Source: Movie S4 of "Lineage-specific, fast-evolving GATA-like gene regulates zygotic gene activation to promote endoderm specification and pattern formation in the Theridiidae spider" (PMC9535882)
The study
The authors look for genes with locally restricted expression in early embryos of the common house spider Parasteatoda tepidariorum, knock them down by parental RNAi, and examine how the germ disc, germ layers and body pattern form.

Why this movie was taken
To follow individual cells in the area between the germ disc and the non-germ-disc region of a live embryo (no RNAi mentioned), from early stage 5 to stage 8. Nuclei are labelled with the injected DNA dye SPY555-DNA (white). Bright-field and fluorescence images were taken every 5 min with a 10x objective in a single, manually adjusted focal plane. The red in the first frame is not explained; it may be the bright-field image. The germ disc (embryonic side) is lower right; the non-germ-disc region (abembryonic side) is upper left. Some cells were tracked manually, so track marks may appear. The clock is d:h:m after the start of recording, 0 to 16 h in the first and last frames. The scale bar is 100 µm in the first frame and 20 µm in the last, so the magnification changes; whether the clock restarts is unknown.

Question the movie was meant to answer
How do cells in and around the germ-disc/non-germ-disc transition area behave over time, and where do they go?

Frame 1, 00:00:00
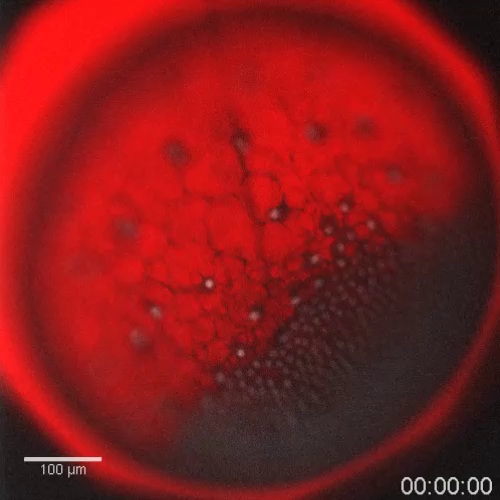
The embryo of this spider is at early stage 5, when most of its cells have gathered into a germ disc on one side of a yolky egg. The disc is a tightly packed epithelium, as its many small, closely spaced SPY555-DNA-labelled nuclei show. Across the abembryonic side, the remaining cells are few and spread thinly over the yolk: isolated nuclei sit in small islands of cytoplasm, with thin strands, probably cytoplasm, running between large yolk granules. The outermost nuclei look blurred because the egg curves out of focus, so their size cannot be compared with the disc's.

Between the two lies the transition area, where nuclear spacing widens over a few cell rows and some nuclei stand alone just outside the edge. Other work on this species shows that the disc's rim becomes the anterior end and its centre the posterior, and that some rim cells move inside to contribute to endoderm and mesoderm. Cells near this border therefore face different fates, but position alone does not reveal which each will take.

Following nuclei to stage 8 will test whether cells stay on their side, cross, divide or sink inward as the disc becomes a germ band. No movement can be judged yet.

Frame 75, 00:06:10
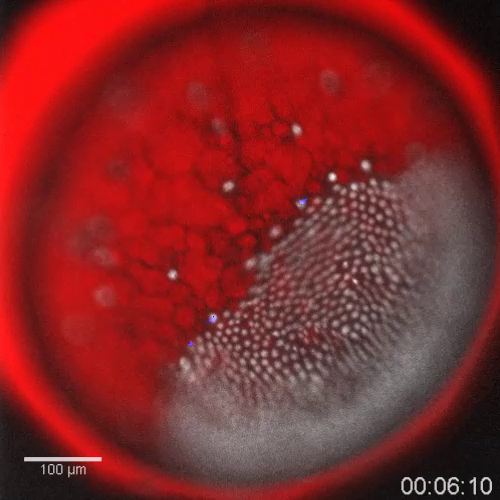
The germ disc is spreading over the yolk toward the abembryonic side as a coherent sheet. Its edge advances roughly 70–80 µm in about six hours, and nuclei deep within the disc move the same way at about 12 µm/h, so the whole sheet shifts rather than its rim alone. The egg's outline stays in place, but yolk near the border drifts the same way at about 3–7 µm/h, so part of the advance may be shared with the egg's contents. The loose fringe of nuclei becomes a sharper border, and most tracked rim nuclei move outward, clearly so by about three hours, rather than crossing deep into the disc. Some non-disc cells also shift away from the edge, but one isolated nucleus is nearly met by the advancing disc, so the border does not simply push every outside cell ahead.

The sheet probably spreads as it thins and rearranges; division may add cells, though it is hard to follow at this magnification. Nuclei behind the middle of the rim become closely aligned in rows, suggesting ordered packing. Late on, some nuclei at the mid-rim blur, which could mean cells sinking inward or simply leaving focus. The brighter SPY555-DNA signal probably reflects dye uptake, so it cannot measure proliferation.

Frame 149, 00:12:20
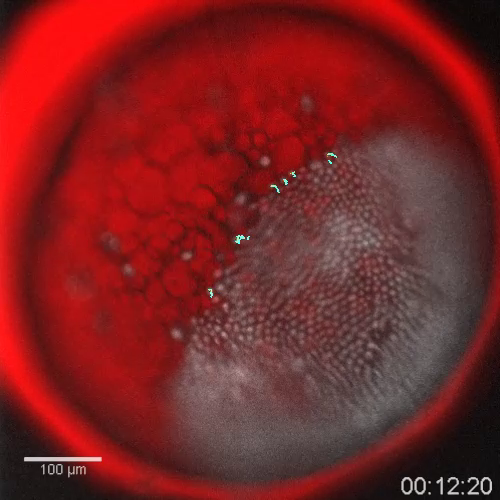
The germ disc keeps expanding abembryonically as a coherent sheet, its border moving roughly another 30–45 µm and less on the lower flank, at about half the earlier rate. The first set of marks ends and new ones begin on cells of the leading row; the newly marked nuclei stay at or just behind the edge, and none is seen running deep into the disc. The non-disc cells behave differently: nuclei on either flank shift tens of micrometres, largely parallel to the border, toward the region facing the mid-rim, so the advancing edge narrows the gap to them without simply pushing them ahead. They may migrate actively or be drawn by tension in the surface layer.

Within the disc, in-focus nuclei become smaller and more closely spaced, which fits division, lateral compaction or both. At the lower flank a bright crowd of nuclei sits right at the rim until about ten hours, then blurs and spreads tens of micrometres inward while the surface nuclei above hold their places; cells there are probably moving beneath the epithelium. From about nine hours a second diffuse patch appears behind the mid-rim. Deeper cells probably lie there too, as expected if germ layers are forming, but the single focal plane shows no individual cell sinking inward.

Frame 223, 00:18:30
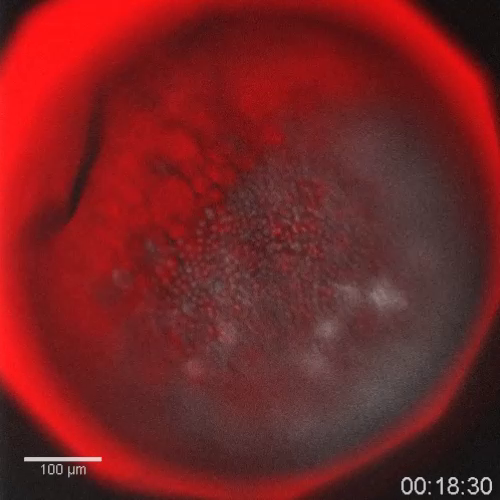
The germ disc gains roughly another 35–55 µm, but the advance is over by about 16.5 hours; after that the upper half of the rim slips back by 10–30 µm. The marks on the leading row end by about 15.5 hours, so those cells stay at the edge for as long as they can be followed. Two non-disc nuclei draw together at 13–15 hours, either clustering or overlapping in projection, then shift about 35 µm toward the disc until the rim reaches them. A nearby single nucleus can no longer be told apart once the disc arrives; it could be incorporated, covered or out of focus.

The diffuse patch behind the rim resolves by about 15 hours into several bright clumps, which travel about 80 µm away from the rim, mostly after 16 hours. Nuclei in the leading part of the sheet move the other way until about 16.5 hours, which fits deeper cell groups, probably internalised endoderm or mesoderm. Yolk and outside nuclei also drift toward the embryonic side from about 15 hours, so part of the clumps' travel may be a shared shift of the egg's contents. A dent deepens abembryonically, perhaps from volume loss. Fading dye and blur prevent counting cells late on.

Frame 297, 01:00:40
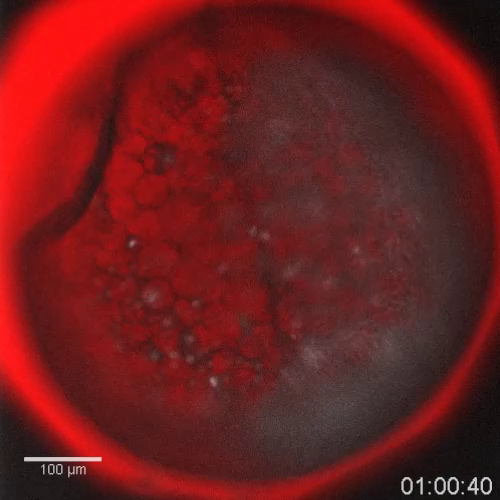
The germ disc thins out on its abembryonic side: where the packed sheet had been, nuclei now lie scattered over yolk, while dense tissue remains toward the embryonic side. In this field nuclear spacing widens from about 18 µm at 20:50 to about 23 µm by 24 hours, having been near 14 µm in the packed sheet. The border of dense tissue ends over 100 µm further toward the embryonic side at mid-rim, although abrupt refocusing at about 20:40 and 22:20 exaggerates the speed of this shift.

The surface cells are not pulled straight back. From about 19 hours, nuclei of the sheet and then the scattered nuclei move together at about 14–18 µm/h, largely along the border toward the upper flank, and the yolk granules move with them at about 6–14 µm/h. The egg's contents are therefore probably turning within the shell as the sheet thins. In this species the disc opens when a dorsal field of sparser nuclei forms (PMC9574639); the scattered nuclei could be that field, but with the marks gone they cannot be traced to rim cells.

One compact, bright yolk-side nucleus lasts about three hours, longer than a typical mitosis, so it may be dying. The deep clumps blur and fade, leaving their fate open. A dark crease appears near the border, and the abembryonic dent lengthens.

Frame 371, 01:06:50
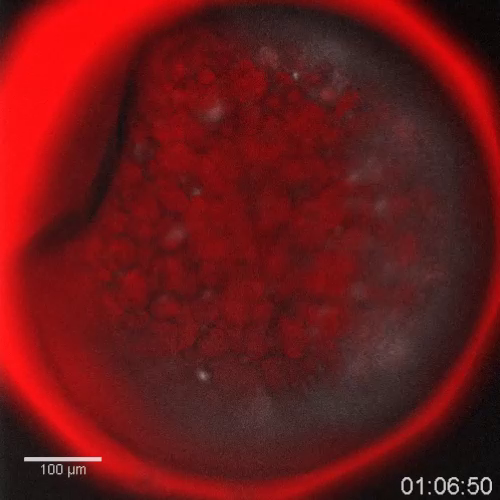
The germ-band tissue keeps withdrawing from the yolk in view while its flanks reach round it. At mid-rim the hazy tissue retreats roughly 100 µm, mostly after about 27.5 hours, exposing yolk granules. Meanwhile, its lower flank extends abembryonically, leaving a broad yolk field with tissue around much of it. This fits the disc opening into a germ band, with a thin layer of widely spaced cells, probably dorsal field, left over the yolk. The dark crease beside the earlier border stays nearly still and then fades as the tissue passes beyond it.

Several yolk-side nuclei drift about 60–105 µm toward the upper flank and the embryonic side, while one near the lower flank barely moves. Yolk granules across the exposed field drift the same way at about 6–10 µm/h, so the nuclei are largely carried along with the yolk. Turning of the egg's contents within the shell is the simplest explanation, since it would look slow near the egg's edge, where the still nucleus lies; a fixed dent in the shell would not show it. Surface flow or migration may add to it. The compact nucleus apparently persists and travels too, making rapid death less likely. Others vanish, perhaps through defocus or dye loss. Diffuse clumps within the tissue may be deeper cells, but their fate remains unresolved.

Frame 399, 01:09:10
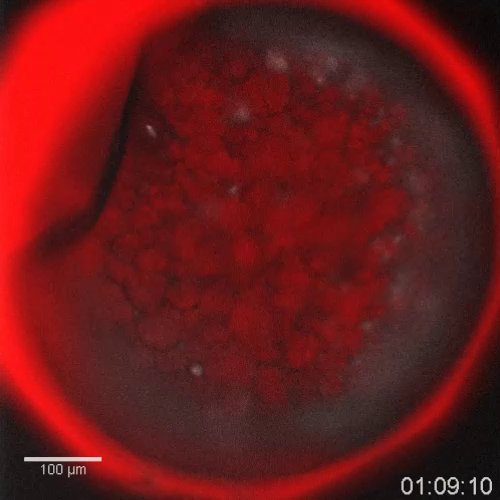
The germ band continues to withdraw from the exposed yolk: at mid-border its tissue retreats about another 70 µm in 2.3 hours. The edge also becomes crisper, with small SPY555-DNA-labelled nuclei strung along it, so a cellular margin now replaces the earlier haze, though a better focal match may contribute.

Yolk-side nuclei travel the same way but unequally. Three move about 35–65 µm toward the embryonic side, one blurring as it goes, whereas the nucleus near the lower flank shifts only about 10 µm. The yolk granules beside them move too, fastest near the upper flank at about 10 µm/h and little near the lower one, so the nuclei again seem to ride with the yolk. The egg's contents may be turning, or retreating tissue may draw yolk and surface cells along together; independent migration is not needed to explain the drift.

Beside the dent, a diffuse nucleus within a clear island, probably cytoplasm, sharpens into a compact bar over the last half hour. It may be condensing for mitosis, but refocusing or an edge-on view could look the same; no chromosome separation is visible.

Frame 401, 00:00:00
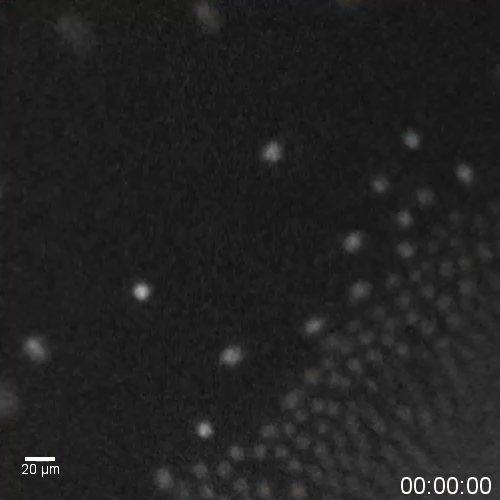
The movie returns to the same embryo's start, as the restarted clock and sparse early pattern show, so the germ band has not reverted to a disc. In its last five minutes, the bar-shaped nucleus by the dent showed no chromosome separation, leaving possible mitosis unresolved.

At this magnification the early stage 5 border is a gradient. Germ-disc nuclei lie roughly 12–15 µm apart in a packed epithelium; rim nuclei stand about 20–35 µm apart, and non-disc nuclei often 70 µm or more, so each outer cell probably covers much more yolk. Several sharply focused non-disc nuclei also look larger and brighter than disc nuclei, although the faint early signal makes size hard to measure here. Fewer divisions or higher DNA content could explain it, but so could uneven dye uptake or the disc lying slightly out of focus. The intermediate rim nuclei might be a distinct population or cells still joining the disc; this single time point cannot distinguish them.

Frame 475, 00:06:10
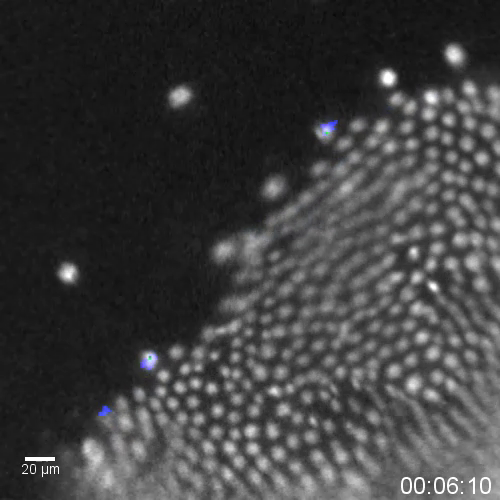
The germ disc's packed sheet catches up with the intermediate rim cells, closing the loose border seen at the start. Marked mid-rim nuclei first move ahead, most clearly between two and three hours (the boldest by about 30 µm). They then nearly stall while smaller, closely packed disc nuclei fill the gap behind them.

From about three hours, nuclei at mid-rim turn hazy and the marks there end one by one; by 06:10 only one mark remains on the upper rim and two on the lower flank. One hazy patch lags behind the advancing edge and ends up inside it, while surface nuclei beside it stay sharp. Sinking below the epithelium therefore explains the blur better than a focus change, and would match the rim internalisation known in this species (PMC9353575), although no cell is seen in depth. Two outside nuclei near mid-rim also blur as the disc approaches.

The disc is also dividing. At about 03:30 several nuclei behind the rim condense into bright bars, and one separates within ten minutes into two small daughters about 15 µm apart. Later, disc nuclei line up in rows along the border, nearly touching, which suggests compaction along the rim.

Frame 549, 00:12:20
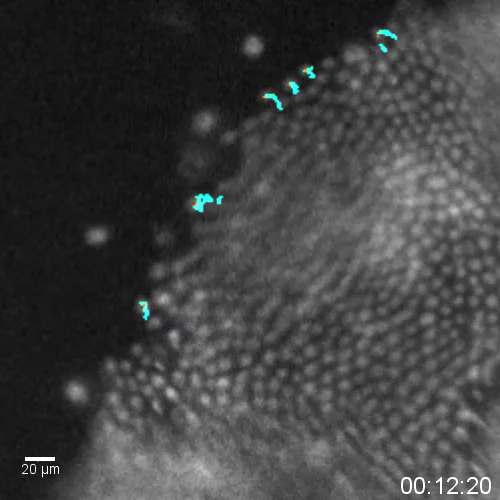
The germ disc keeps advancing, but now its closely packed cells form the leading row and move unevenly. New marks begin along this row from about 07:10–08:15, as the last older ones end. Three neighbours on the upper rim keep their order and advance about 35 µm in the last three hours, as in a cohesive epithelium, whereas lower-flank cells nearly stall.

Mid-rim and lower-flank marks end one by one after about 11 hours, amid blurred nuclei. Two outside nuclei facing mid-rim stay ahead of the edge but fade to haze, so cells here may be sinking, though the curved egg leaving focus remains possible. At the lower flank, a bright crowd of nuclei gathers at the rim by about seven hours and from about ten hours smears inward as a diffuse band beneath sharper surface nuclei, the clearest sign here of cells moving under the sheet.

Disc nuclei become more crowded, their spacing falling from about 12.5 to 10 µm on the upper side. Division contributes: at about 08:35–08:55 a group of nuclei behind the mid-rim condenses into bright bars and smaller nuclei appear in their place. Compaction may add to the crowding. Some lower-flank nuclei look like bright bars near 12 hours, possibly also condensed.

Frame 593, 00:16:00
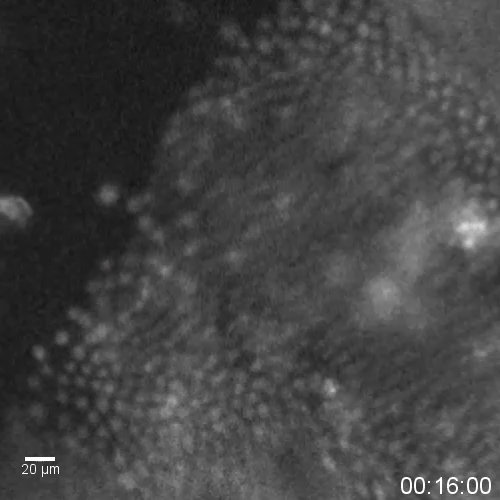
The germ disc's spread is uneven in time: its rim creeps until about 14:10, when a tracked lower-flank cell has nearly stalled, then gains roughly 25–50 µm by 16:00. Outside nuclei barely shift during this later burst, or drift slightly toward the disc, so the sheet advances over the yolk rather than the whole egg turning with it.

Small disc nuclei again take over the edge, while the last mid-rim and lower-flank marks end by 14:45 and the upper ones by 15:25. The disc reaches two outside nuclei by about 13:35, after which they cannot be told apart; they may join the sheet or be covered. A third travels about 25 µm, largely along the border, before the rim nears it.

Behind the rim, the diffuse patch moves about 30 µm inward and condenses by 15:25 into two bright clumps that then hold nearly still. Surface nuclei in the leading part of the disc move the opposite way, so the clumps are probably deeper internalised cells, as expected for germ-layer formation. The epithelium between is too hazy to show cells entering.

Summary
The early spider embryo is a thin cell layer over yolk, packed on one side as the germ disc and sparse on the other. For roughly 16.5 hours the disc spread abembryonically as a coherent sheet, by about 70–80 µm in the first six hours and more slowly and unevenly after. Its small nuclei caught up with the looser rim cells by about 6 hours, and later disc cells formed the leading row. Divisions were visible at about 3.5 hours and probably at 8.7 hours, and spacing fell from about 12.5 to 10 µm on the upper side by 12 hours. Bright diffuse cell groups appeared at the lower-flank rim and behind the mid-rim and shifted inward beneath the surface nuclei, probably as internalised germ-layer cells. From about 19 hours the abembryonic part of the sheet thinned into scattered nuclei while yolk and nuclei drifted together toward the upper flank. By 30–33 hours tissue surrounded much of a widening yolk field, as expected when the disc opens into a germ band. The close-up replays the first 16 hours, with individual rim cells marked.

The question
The movie answers this partly. Marked rim cells first moved outward; many at mid-rim then stalled, blurred and were overrun by the sheet while neighbouring surface nuclei stayed sharp, so they probably sank inward (close-up 00:03:00–00:06:10). None was seen running deep into the disc along the surface. A second set of marks followed disc cells that became the leading row. Outside cells shifted along the border or stayed nearly in place, and the disc reached some of them, after which they could not be distinguished. Clumps moving away from the rim (00:10:00–00:18:30) support internalisation, but no single cell was followed inward, and part of their later travel is shared with the yolk. Marks ended by 15:25, before the sheet thinned, so early rim cells cannot be linked to later germ-band or yolk-side cells (00:18:30–01:09:10).

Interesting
1. Non-disc nuclei look larger and brighter than disc nuclei, about 11 against 8 µm across at 00:02:00 in the close-up; few remained in focus for comparison by 00:06:10. These cells may have stopped dividing early or become polyploid. Confidence is moderate for size, low for DNA content, because dye uptake and focus vary. Test: measure integrated DNA signal in fixed, z-sectioned embryos, with EdU and phospho-histone H3.

2. Mid-rim nuclei form tight rows parallel to the border at 00:06:10. Tension or crowding along the rim may align cells before some move inward. Confidence is moderate for the pattern, low for the cause, since surface tilt would foreshorten spacing. Test: image membranes in 3D, then ablate junctions along and across the rows and compare recoil.

3. From about 19 hours yolk granules and yolk-side nuclei drift together, first along the border and later toward the embryonic side (00:19:00–01:09:10). The egg's contents may turn inside the shell as the disc opens, or retreating tissue may draw yolk and surface cells along. Confidence is high for the shared movement, low for its cause. Test: image the egg from several sides, track yolk and surface nuclei in 3D, and cut the layer between yolk-side cells and the germ band.

